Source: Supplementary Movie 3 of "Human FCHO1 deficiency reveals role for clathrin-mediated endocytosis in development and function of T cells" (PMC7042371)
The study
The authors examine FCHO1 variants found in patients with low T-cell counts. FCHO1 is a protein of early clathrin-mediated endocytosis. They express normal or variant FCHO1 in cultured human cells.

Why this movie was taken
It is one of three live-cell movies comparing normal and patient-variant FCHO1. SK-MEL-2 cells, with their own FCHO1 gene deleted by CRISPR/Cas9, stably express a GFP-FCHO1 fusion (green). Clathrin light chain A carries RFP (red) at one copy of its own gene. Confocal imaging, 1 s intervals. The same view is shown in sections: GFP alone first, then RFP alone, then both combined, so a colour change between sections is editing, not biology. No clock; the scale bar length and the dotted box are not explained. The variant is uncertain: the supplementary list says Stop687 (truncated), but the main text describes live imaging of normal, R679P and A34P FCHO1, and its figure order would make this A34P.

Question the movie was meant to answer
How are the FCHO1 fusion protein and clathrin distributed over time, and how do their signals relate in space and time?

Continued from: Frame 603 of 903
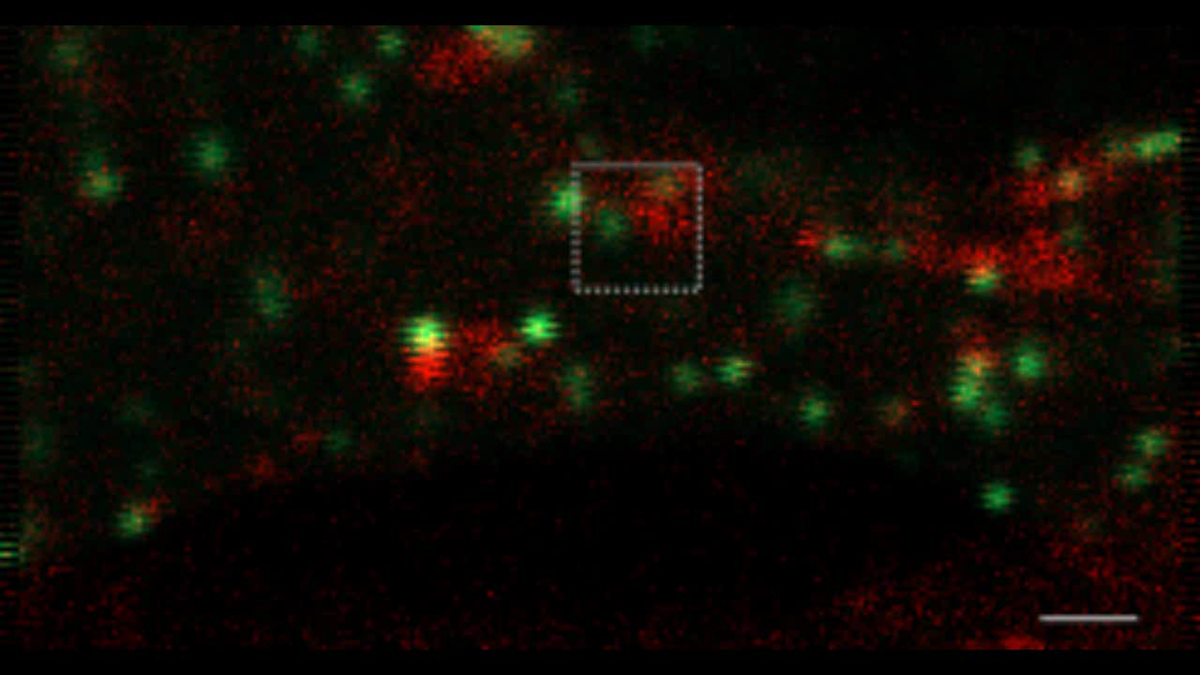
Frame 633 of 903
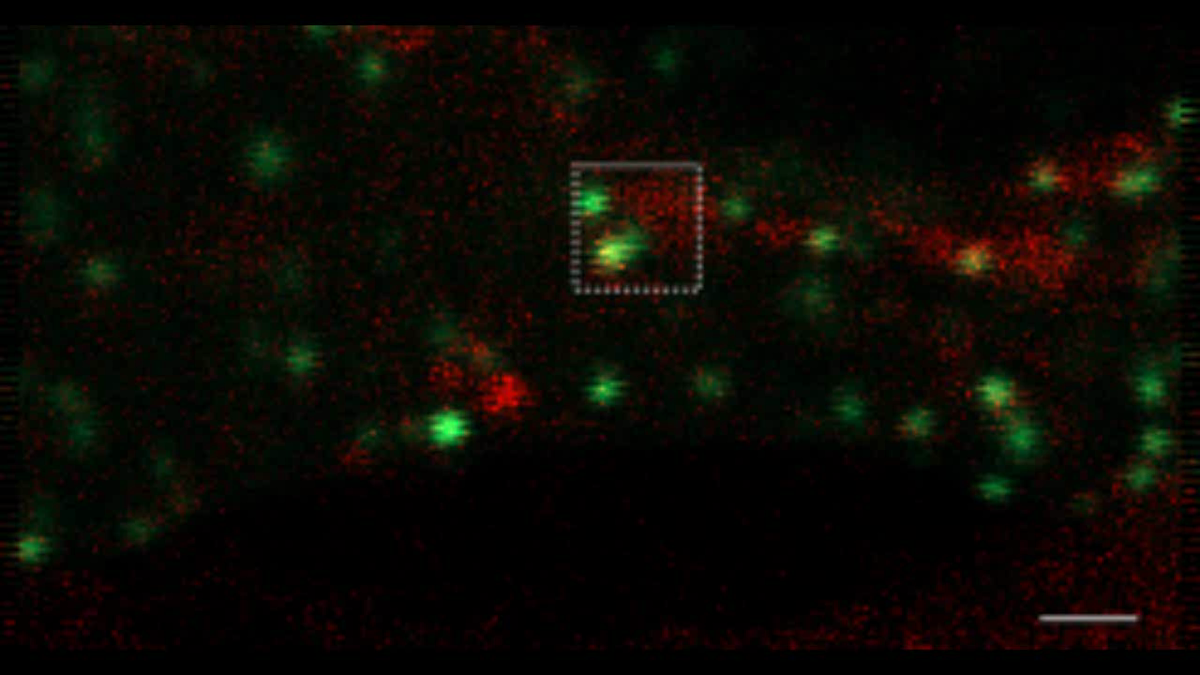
FCHO1 bodies and clathrin-bearing membranes meet, part and meet again, and most of these contacts are too loose for a shared coat. Near the sharp FCHO1 edge, the brightest body starts against the compact clathrin spot, swings to its other side within 5 s (at 1 s per frame), separates, touches again, drifts well clear, then returns. Both keep their signal while apart, so neither needs the other to persist.

A second bright body reaches that clathrin spot by about 20 s, then leaves quickly for the box, where it adjoins the dimmer resident body. It now carries about three times the clathrin signal of an equally bright FCHO1 body nearby. Spill-over of FCHO1 signal cannot explain such a difference, so this body probably carries a little clathrin-coated membrane, though overlap in depth is possible.

One body on the far streak stays mixed with clathrin throughout. Association therefore ranges from brief to sustained, probably through docking or weak binding, and chance crowding alone explains this body less well.

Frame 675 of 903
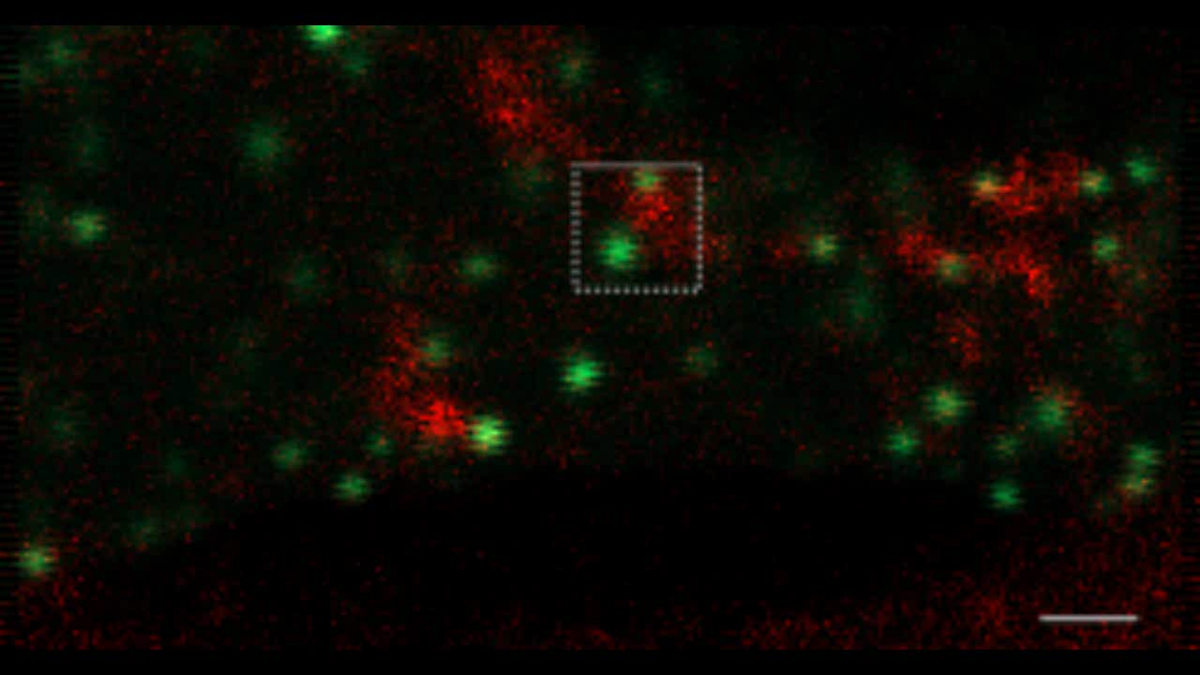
Two FCHO1 bodies join into what looks like one and then part, while another stays beside a moving clathrin structure. In the box, a clathrin-bearing body and its FCHO1-bright neighbour lie side by side for about 14 s, with the clathrin signal of the first nearly twice that of the second. They then look like one round, brighter body for about 12 s. At about 33 s the FCHO1 signal drops by some 40% and most of the clathrin overlap goes, both within 2 s, leaving a body like the original neighbour; other bright bodies appear just outside the box at the same moment. The clathrin-bearing partner therefore probably left. This was adhesion or overlap in depth, not secure fusion, and no coat built up during it.

Near the sharp FCHO1 edge, an FCHO1 body abuts the clathrin spot from about 14 s on. As clathrin shifts back and forth, the body follows on the same side; another nearby body is left behind. Moving together favours tethering over chance crowding, although the two signals remain offset. A broad clathrin patch beside the box becomes distinct by 35 s with no FCHO1 body at its core.

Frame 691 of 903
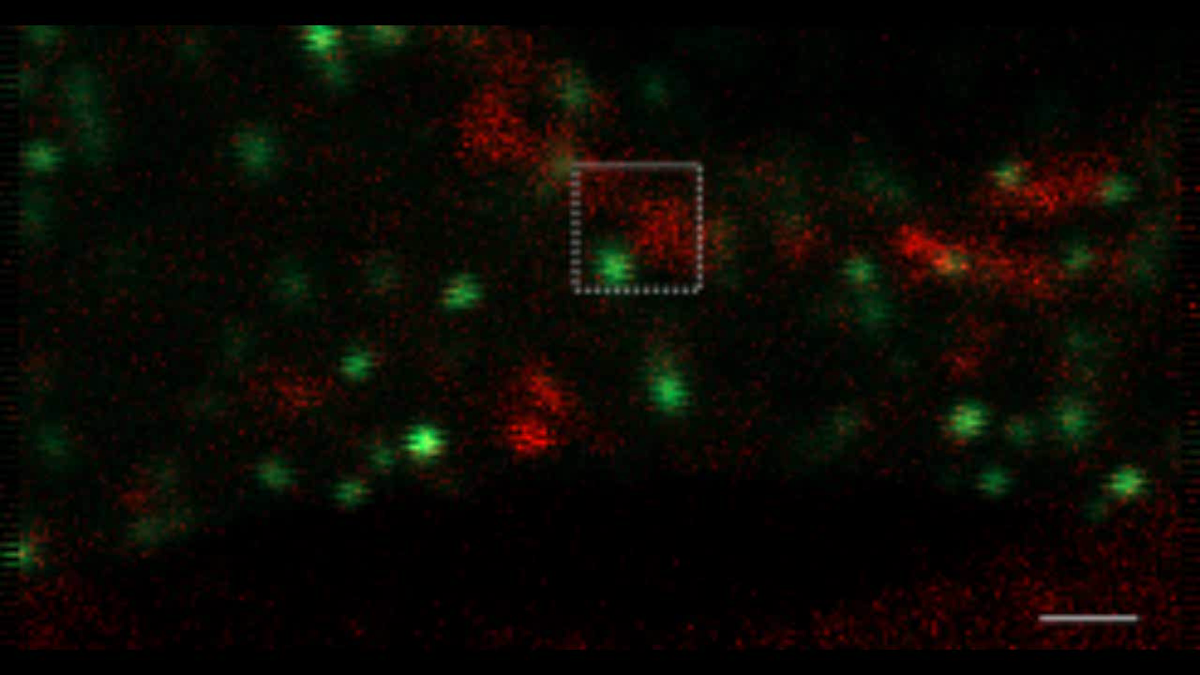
The contact near the sharp FCHO1 edge breaks, so the tethering I favoured in the last note was at most temporary. Between 3 and 5 s (at 1 s per frame), the compact clathrin structure shifts past the FCHO1 body, leaving the body against its opposite side. By 13 s they are clearly apart. A second bright body touches the far end of the same structure at about 8 s, with a little overlap, and is clear of it by 13 s. Clathrin ends without an adjoining FCHO1 body, and all three keep their signal. This suits weak, reversible docking or crowding as organelles move, rather than a shared coat being built.

In the box, the body left after the earlier contact persists without gaining clathrin. The mixed body at the clathrin patch's edge is gone by 13 s; one appearing just outside may be the same body, but its identity is uncertain.

On the far streak, one body remains mixed with clathrin throughout, so a minority do associate more durably, or stay overlapped in depth.

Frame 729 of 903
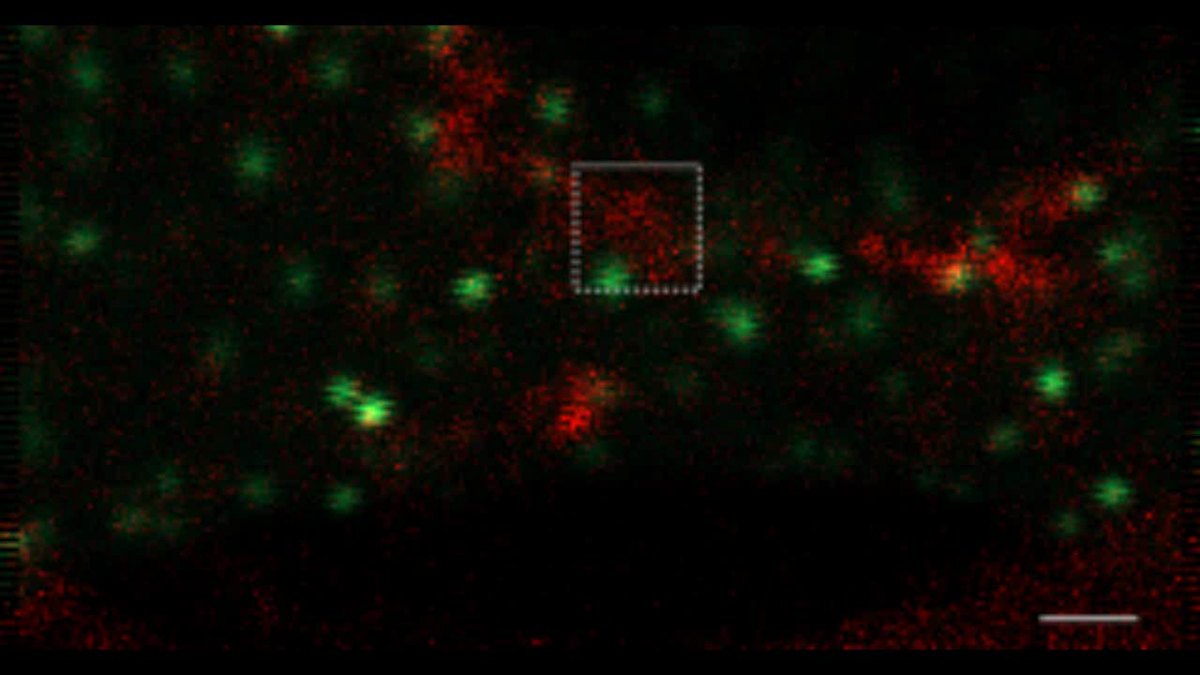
FCHO1 bodies keep meeting each other and clathrin-bearing membranes without building a shared coat. The body lying between the box and the sharp FCHO1 edge approaches the box body over the first 13 s (at 1 s per frame), comes close to it, then moves away along the cell. Proximity alone therefore does not ensure fusion, and depth separation may prevent real contact. The box body persists while the adjacent clathrin patch loosens, and it gains no clear clathrin.

A weak clathrin patch drifts beside the brightest body, then fades by about 32 s, whereas that body stays bright and joins a neighbouring body as a pair in the last 6 s. The compact clathrin structure near the sharp edge also drifts, with only a faint FCHO1 spot overlapping its edge late on.

On the far streak, one body stays embedded in clathrin for the whole interval, as it has since the section began, about two minutes in all. That is far longer than a chance crossing. It suits stable docking on one membrane or a long-lived mixed assembly, with neither signal showing a pit-like rise and loss. The clathrin streaks converge into a branched shape around it, suiting tubular membrane remodelling.

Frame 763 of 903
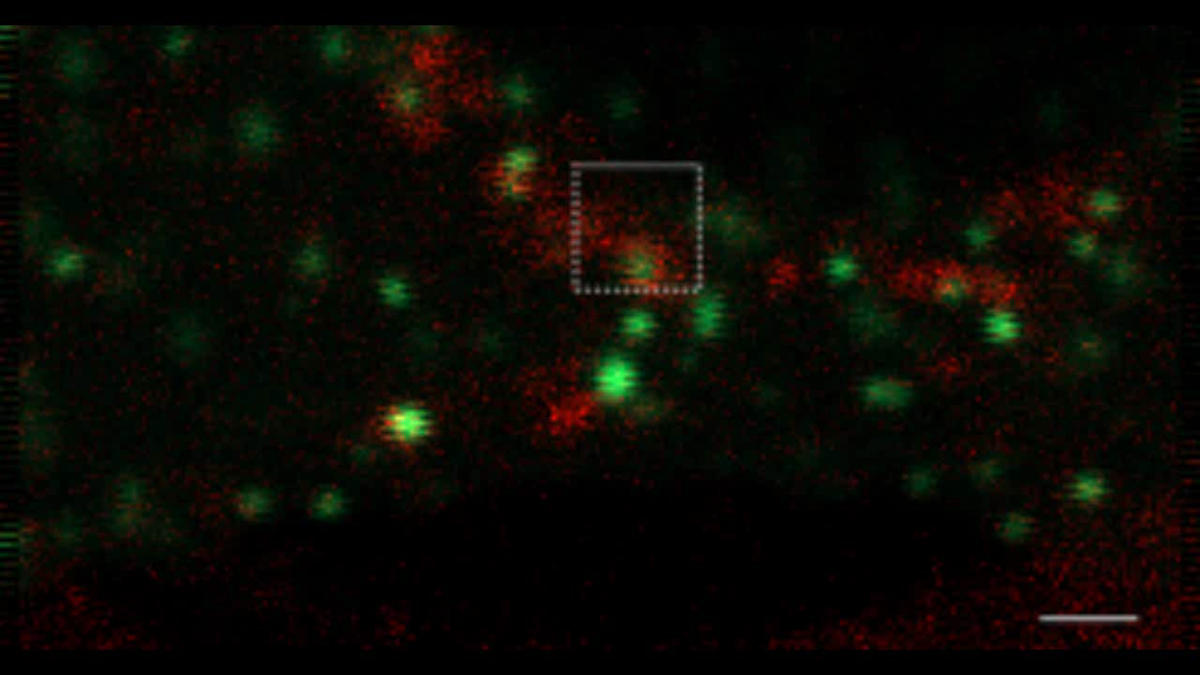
FCHO1 bodies still collide, and occasionally seem to fuse, while their overlap with clathrin depends on which membrane they drift against. A bright body appears against another near the box at 4 s (at 1 s per frame) and is about 0.8 of a scale bar away by 6 s. It makes a second step of similar length within 2 s at about 10–12 s, drifts back, then slows beside the compact clathrin structure. Such bursts exceed the usual wandering and might be brief motor transport. It ends touching that structure but stays clathrin-poor, which suits loose docking or crowding.

Another body presses against the box body at about 23–28 s and then separates, so even apparent contact need not cause fusion. The pair on the other side merges, reopens and ends as one round body; fusion is likely but not yet secure.

The box body dims and by the end overlaps clathrin that has gathered around it. Beside the box along the signal-poor zone, a stacked pair has clathrin mainly on one member for about 11 s. Both could be docking on tubules, overlap in depth, or local clathrin recruitment.

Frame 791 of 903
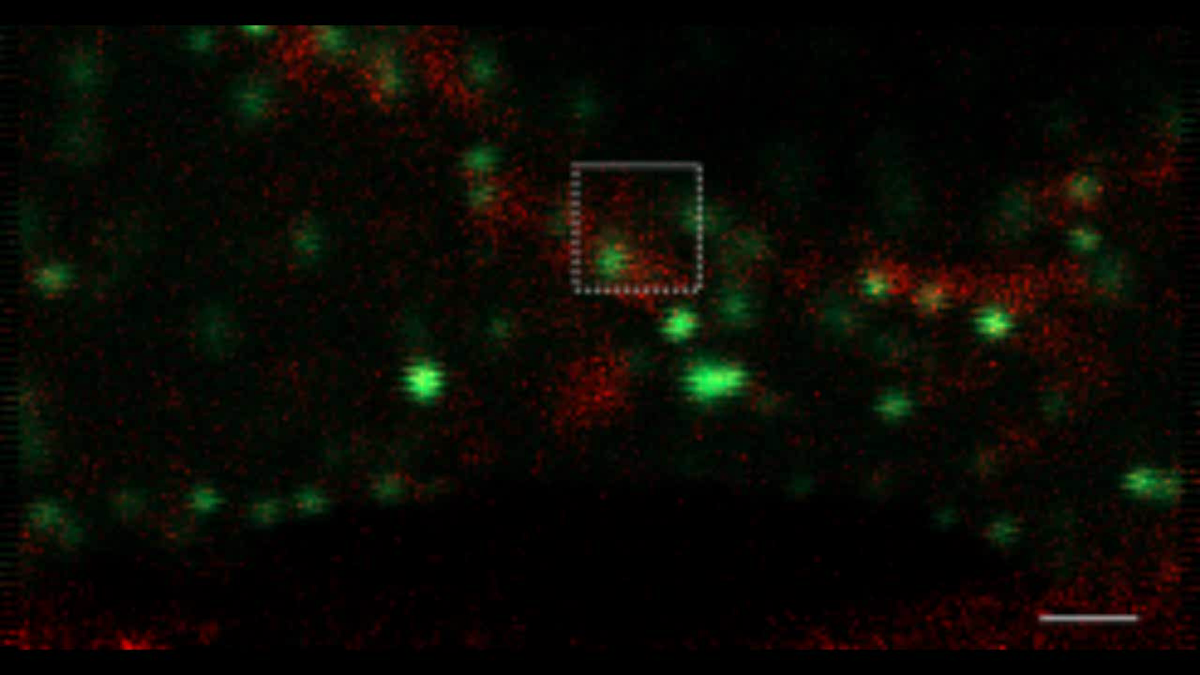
Most FCHO1 bodies and clathrin-coated membranes keep changing partners, which argues against a stable shared coat for them. The body touching the compact clathrin structure near the sharp FCHO1 edge leaves it within 5 s (at 1 s per frame). That clathrin stays behind and spreads into a looser patch, while the departing body joins others: they form an elongated shape at about 14 s, a chain of three by 19 s, and finally an elongated pair beside a separate body. Contact without rounding up suits slow-fusing condensates or adhering vesicles.

The box body stays overlapped by clathrin for about 23 s, with a second FCHO1 body visible below it from about 14 s; at the end one body remains and the clathrin around it has thinned. In the stacked pair along the signal-poor zone, clathrin overlap shifts from one member to the other and then weakens in both, favouring passing tubules over stable recruitment.

The round body on the other side of the compact clathrin structure stays single throughout. That favours fusion with its former partner, although its total signal is little higher than before they met. Its mixed edge largely vanishes within 5 s.

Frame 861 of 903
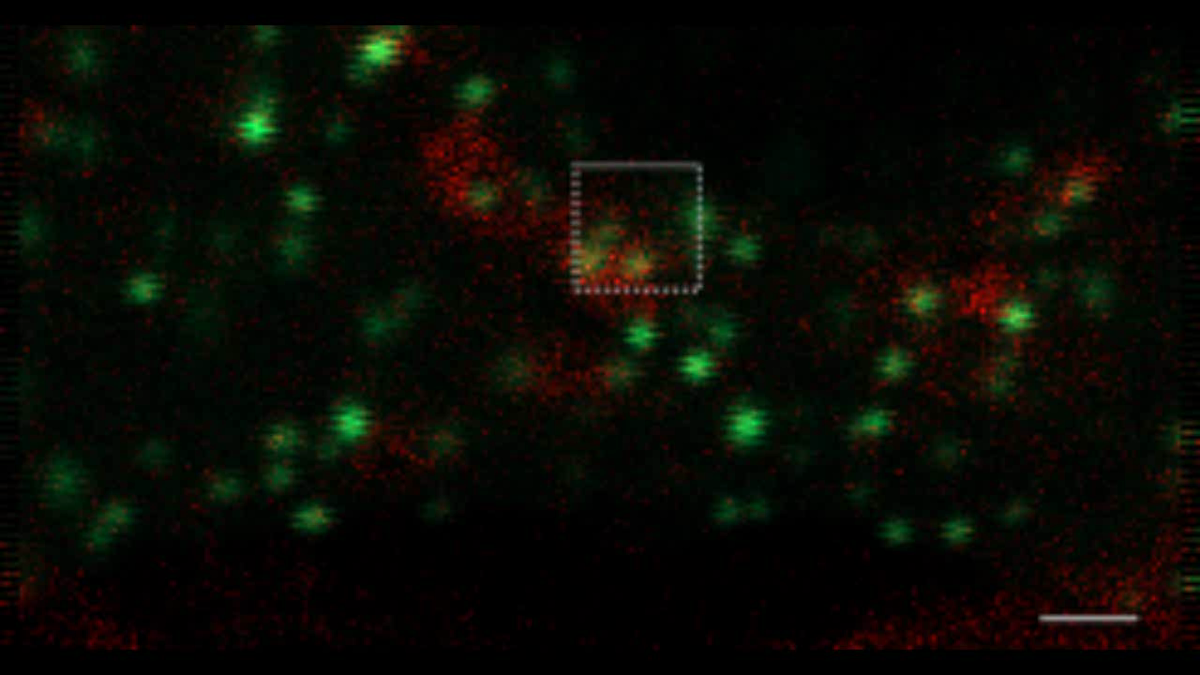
FCHO1 bodies now form a longer-lived neighbourhood with one clathrin-bearing membrane, while other contacts stay reversible. In the box, a second body is distinct by 12 s (at 1 s per frame) and a third by 35 s. They rearrange within the clathrin haze until the end without fusing into one, although clathrin fills the space between bodies as well as overlapping them. That suits several bodies docked on, or lying among, endosomal or trans-Golgi membrane better than each building its own coat.

The bright pair beside the box turns, opens by about 36 s and is well apart by 47 s, so its members adhered or merely overlapped without fusing. The far clathrin streak breaks up after 23 s and gathers into a compact patch. One bright FCHO1 body stays on that patch for the whole interval, another close by, so association there lasts over a minute. Near the sharp FCHO1 edge, clathrin ends as a loose band between two faint, mixed bodies, probably through membrane reshaping or focal movement.

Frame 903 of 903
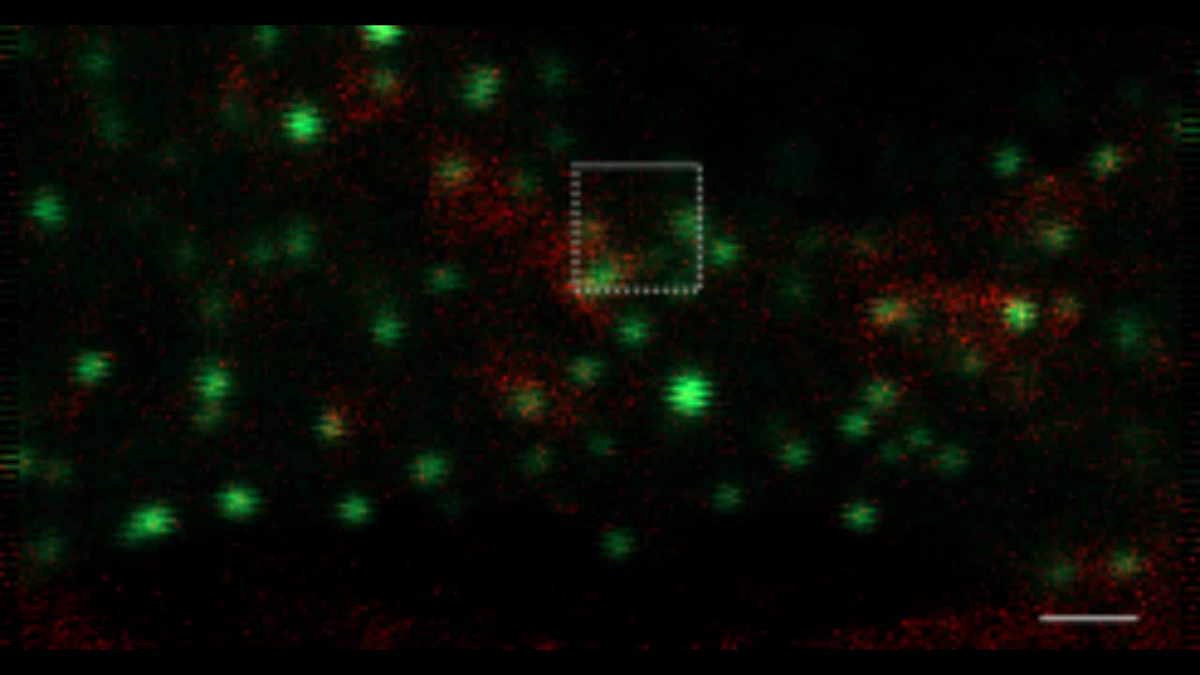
Two FCHO1 bodies appear to fuse without building a clathrin coat. The two bright bodies between the box and the sharp FCHO1 edge draw together over the first 21 s (at 1 s per frame), then become one round, brighter body by 28 s and stay single to the end, about 15 s, with roughly their combined FCHO1 signal. This is the same event seen with GFP alone near frame 301. A weak clathrin signal centred on both partners carries over into the joined body, but it does not build up. An earlier pair in the box looked single for a similar time and then parted, so fusion is probable rather than proven; if real, its slowness suits viscous condensates.

Clathrin-bearing membrane meanwhile stretches from the patch along the signal-poor zone into the box, then breaks up by 35 s, although one mixed body remains within that patch. On the far streak, the compact clathrin patch spreads again into a band, keeping two FCHO1 bodies, so some docking lasts tens of seconds.

Overall, this variant still self-associates but shows no clear pit cycle shared with clathrin. Weak membrane anchoring would explain this, but neither A34P nor Stop687 is proven.

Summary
FCHO1 normally helps start clathrin-coated pits at the plasma membrane. Here the variant forms mobile bodies among clathrin-bearing membranes. The movie replays one recording of about 300 s three times. With GFP alone (frames 1–301), 50–65 bodies in focus wander, meet, part and occasionally seem to merge; most spread almost diffusively, about 0.4 of a scale bar in a minute, and many last minutes. With clathrin alone (303–601), a few large structures reshape for minutes, probably trans-Golgi or endosomal membranes, and several small spots coincide with FCHO1 bodies. Overall clathrin dimming of about a quarter is probably bleaching. FCHO1's sharp edge creeps outward. Clathrin haze beyond it has almost no diffuse FCHO1 at first, so it may belong to a neighbouring cell; the dark oval between is not securely a nucleus.

In the combined section (603–903), two bodies in the box look single from about 51 s, but one leaves by 64 s and takes most of the overlapping clathrin signal with it. From 72 to 88 s, clathrin slips past a body it had moved with. Bodies cluster in clathrin haze in the box by about 258 s. By about 287 s, two bright bodies become one and stay so to the end. FCHO1 self-association persists, but no shared pit cycle is visible.

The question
FCHO1 occupies many round, moving bodies, whereas clathrin is mainly on fewer, broader, reshaping structures. Their main pools differ in space, but overlap exceeds chance: about half of the brighter bodies at frame 603 lie on raised clathrin signal, against one in seven nearby points. That signal is usually weak and centred on the body. Equally bright neighbours can differ threefold in clathrin, so it is not all spill-over, though some may be. In time, most contacts form and break while both signals persist (603–691), but one body on the far streak stays embedded in clathrin for minutes, and those in the box for over a minute. I saw no FCHO1 body appear, gain clathrin and vanish with it.

The movie answers this partly: dim coats, depth overlap and possible spill-over limit it. It contains no normal-FCHO1 comparison. In the companion movies, normal FCHO1 is concentrated at the cell rim, and the variant labelled A34P is diffuse without such bodies. If the labels are right, this cell expresses Stop687. That would be surprising, since the F-BAR domain it keeps binds membrane on its own in HeLa cells (PMC4215538); the variant remains unproven.

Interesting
1. FCHO1 bodies can stay paired for tens of seconds before looking like one round, brighter body (861–903), yet an earlier such pair parted again (651–667). They could be viscous condensates or sticky aggregates or vesicles; I am only moderately confident of any fusion. Photobleaching recovery, faster volumetric imaging and correlative electron microscopy could separate these.

2. A body on the far streak stays with clathrin for minutes, and many bodies carry a weak clathrin signal. The variant might dock on trans-Golgi or endosomal membrane, or trap a little clathrin. Confidence is moderate that association exceeds chance, low for its nature. Single-label controls for spill-over, TGN46 and EEA1 markers would test it.

3. Mobility differs strongly: one bright body twice moved about 0.8 of a scale bar within 2 s, then drifted back (733–763), whereas others barely drift. This could mean intermittent motor transport, cytoplasmic jostling or uneven tethering. I am fairly sure of the difference, unsure of its cause. Single-particle tracking with nocodazole or actin inhibitors would test it.

